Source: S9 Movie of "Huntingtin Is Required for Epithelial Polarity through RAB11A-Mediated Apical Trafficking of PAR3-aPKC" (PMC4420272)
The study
The authors ask what huntingtin (HTT) does in epithelial polarity, lumen formation and vesicle traffic, using mouse mammary gland and 3-D cultures of MCF-10A and MDCK (dog kidney) cells. One part tests the microtubule motor kinesin 1.

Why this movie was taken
It is the control for the kinesin 1 knockdown movie. MDCK cells treated with a non-targeting siRNA (si-Control) were grown for 4 days in Matrigel, where they form cysts (called acini in the caption), and were given FM4-64 in the medium for 30 min before imaging. FM4-64 is a lipophilic dye that marks membranes and is used to follow endocytic vesicles; it is the only signal, shown in grey. Single panel, live spinning-disk confocal, maximum intensity projection of 50 planes (0.6 µm apart in the caption, 1 µm in the methods). Stacks were taken every 5 min for 2 h, but the file has only 4 frames, so the interval between them is not known. No clock or scale bar is visible.

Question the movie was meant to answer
Where is the dye in the cells of a control cyst, and does its distribution change over time?

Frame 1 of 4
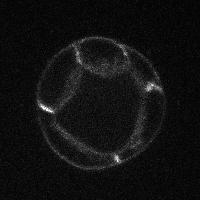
This control MDCK cyst is a hollow, polarised epithelium: a single layer of cells, about five of them cut in this view, surrounds one lumen, with basal surfaces facing the Matrigel and apical surfaces facing inward. Tight junctions normally seal the lumen and keep apical and basolateral membranes distinct. FM4-64 added to the medium should therefore enter first the basal and lateral membranes, then be carried inward by endocytosis. In polarised MDCK cells, many microtubules run along the apicobasal axis with minus ends toward the apex, so dynein and kinesins can move vesicles between the two sides. Kinesin 1 is intact here, so this cyst sets the baseline for the knockdown.

After the 30 min labelling, the dye outlines the basal surface and is strongest at several cell–cell contacts, where two membranes lie together. Each cell also has a broad, grainy band beneath or at its lumen-facing surface, widest in the dome-shaped cell and already about 1.4 times as bright as the basal outline. Its thickness suggests crowded subapical endosomes rather than apical membrane alone, though single vesicles are not resolved and a slanted membrane could broaden it. The cell interiors are dim. The lumen is dark, but FM4-64 hardly fluoresces in water, so this does not prove that the seal is tight. The clear lumen also makes the image resemble a section rather than a full projection, so the whole cyst probably has more cells than are seen here.

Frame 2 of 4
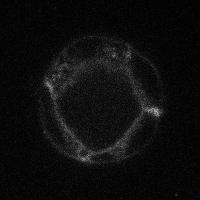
The control cells now hold relatively more FM4-64 at the lumen side than at their Matrigel-facing surface: the apical band goes from about 1.4 to 2.3 times the basal brightness. Nearly all of this comes from the basal side, which dims by about 40% and almost vanishes along parts of the lower cells, while the apical band hardly brightens. That fits basal membrane losing dye to endocytosis, but does not yet show the dye arriving at the apex. Two of the three brightest cell–cell contacts have also dimmed. Grainy patches extend deeper into the upper cells and near the contacts, probably clustered endosomes caught between the two surfaces. Uniform bleaching would not by itself change the apical-to-basal ratio, but a tilted or shifted optical section could.

The epithelium also appears to have turned: the three brightest contacts are each displaced clockwise by 20–30°, if they are the same junctions. MDCK cysts can rotate collectively in Matrigel (PMC12714399), although the upper contacts are harder to match. The lumen stays open and dark, so polarity looks preserved. This control alone cannot show which motor moves the dye.

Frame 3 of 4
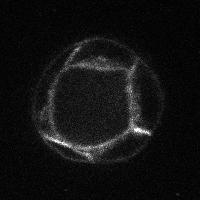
The control cells now gain FM4-64 on the lumen side: the nearly continuous apical band brightens by about 70% since the previous frame, while the thin basal outline rises by only about 20%, leaving the apex more than three times as bright. The cyst as a whole is also brighter by over 40%, so the cells are probably still taking up dye, unless the plane has changed. Grainy dye forms mounds just beneath the apical surface in the top and right cells, and in the left cell a patch sits deeper, beside the lower-left contact. These fit endosomes, while most of the deeper cytoplasm stays dim. This supports net delivery to, or retention near, the apex, but individual vesicles cannot be followed.

Several cell–cell contacts are crisp and bright again. Their dimming in the previous frame is therefore weak evidence that they had lost dye to endocytosis; a change of optical plane, or fresh dye, could explain the recovery.

The epithelium probably keeps rotating: the whole pattern fits a further clockwise turn of about 25°, though single contacts shift by unequal angles, suggesting some tilt or cell rearrangement. At the lower left, an oblique contact separates a thin cell wedge from the lumen in this view, probably an overlap of neighbours. The lumen looks more angular but is no smaller, and remains single and open, so polarity appears maintained.

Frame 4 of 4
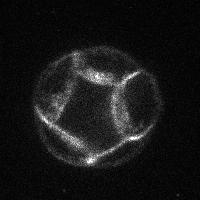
The control cells end with still more FM4-64 on the lumen side: the apical band brightens by about another half and is broad and grainy in the top, left, right and lower-left cells. The basal outline stays faint beside it, at about a quarter of its brightness, though it is nearly as bright as in the first frame. The apical bias has therefore grown at every step, and since the second frame mainly because the apex gained dye. This fits endosomes accumulating beneath the apical surface, although a slanted section could add to the width and brightness of the bands. The lower-right cell has only a thin apical line, as bright as some of the broad bands, so the pool looks uneven in depth between cells.

The lumen is five-sided and its area in this view is about 40% smaller, though the cyst's outline does not shrink. Taller or bulging cells could do this, but a section nearer the lumen's roof or floor would also narrow it and widen slanted apical bands.

The clockwise turn does not visibly continue. Four of the five contacts lie almost where they were, and only the lower-left one has moved, opening the former wedge into a full cell facing the lumen. Tilt or rearrangement of neighbours explains this better than rigid rotation, but a turn by one whole cell would look similar. One open lumen persists, consistent with maintained polarity.

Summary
This control MDCK cyst is a polarised epithelium, with about five cells cut around a single lumen in this view. FM4-64 from the medium should enter basal and lateral membranes first, then be internalised and carried along microtubules toward the apex, with kinesin 1 intact. In frame 1, after 30 min of labelling, the dye marks the basal outline and cell–cell contacts, but a broad, grainy band already lies at the lumen side. In frame 2 the basal outline dims by about 40% while the apical band barely changes. In frames 3 and 4 the apical band itself brightens, to almost three times its first level, while the basal outline only recovers toward its starting brightness. The signal of the whole cyst doubles, so dye uptake probably continues. By frame 4 the band is broad in most cells, probably reflecting crowded subapical endosomes. Contacts dim in frame 2 and then brighten, through changes of optical plane or fresh dye. The cyst seems to turn clockwise through frame 3 but not visibly in frame 4. The lumen becomes angular, looks smaller only in frame 4, and stays single and open. The imaging lasted 2 h, but the frames cannot be given exact times.

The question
Answered for the distribution, not for the mechanism. FM4-64 lies mainly at or just beneath the apical surface and at cell–cell contacts, with a thin basal outline and mostly dim deeper cytoplasm. The distribution does shift apically: the apical band is about 1.4, 2.3, 3.3 and 3.9 times as bright as the basal outline in frames 1 to 4. Two other control cysts of the study show the same trend from a weaker apical start. That fits apically directed transport or retention. However, the lumen-side signal also rises in the study's nocodazole cyst, where the dye additionally spreads through the cytoplasm of several cells, so the rise alone is no test of microtubule transport; how tightly the dye is confined to the apex is more telling. The plane changes, and four frames do not resolve vesicle movement. Apical membrane and subapical endosomes cannot be separated, and kinesin 1's role needs the knockdown movie.

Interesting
1. The cyst probably rotates, then stops: the pattern fits clockwise turns of about 28° and 25° up to frame 3, but four of five contacts stay in place in frame 4. This could reflect collective migration on the matrix, as reported for MDCK cysts in Matrigel (PMC12714399). Confidence is moderate, because a turn by one whole cell would look similar. Nuclear tracking in full stacks, with and without Rac or integrin inhibition, would separate rotation from tilt and rearrangement.

2. The subapical pool differs between neighbours: in frame 4 the lower-right cell has a thin apical line, as bright as some of the broad bands beside it. Cells may differ in uptake, recycling or cell-cycle stage, or be cut at different angles. Confidence is low. Measuring dye per cell in three dimensions with a Rab11 marker would test this.

3. The lumen keeps its area through frame 3, then is about 40% smaller in frame 4, with straighter walls, while the cyst outline does not shrink. Lower lumen pressure or greater apical actomyosin tension could do this, as could a different section, which the sudden change and the broader bands favour. Confidence is low. Measuring lumen volume over time with a myosin reporter, then adding forskolin or blebbistatin, would distinguish them.

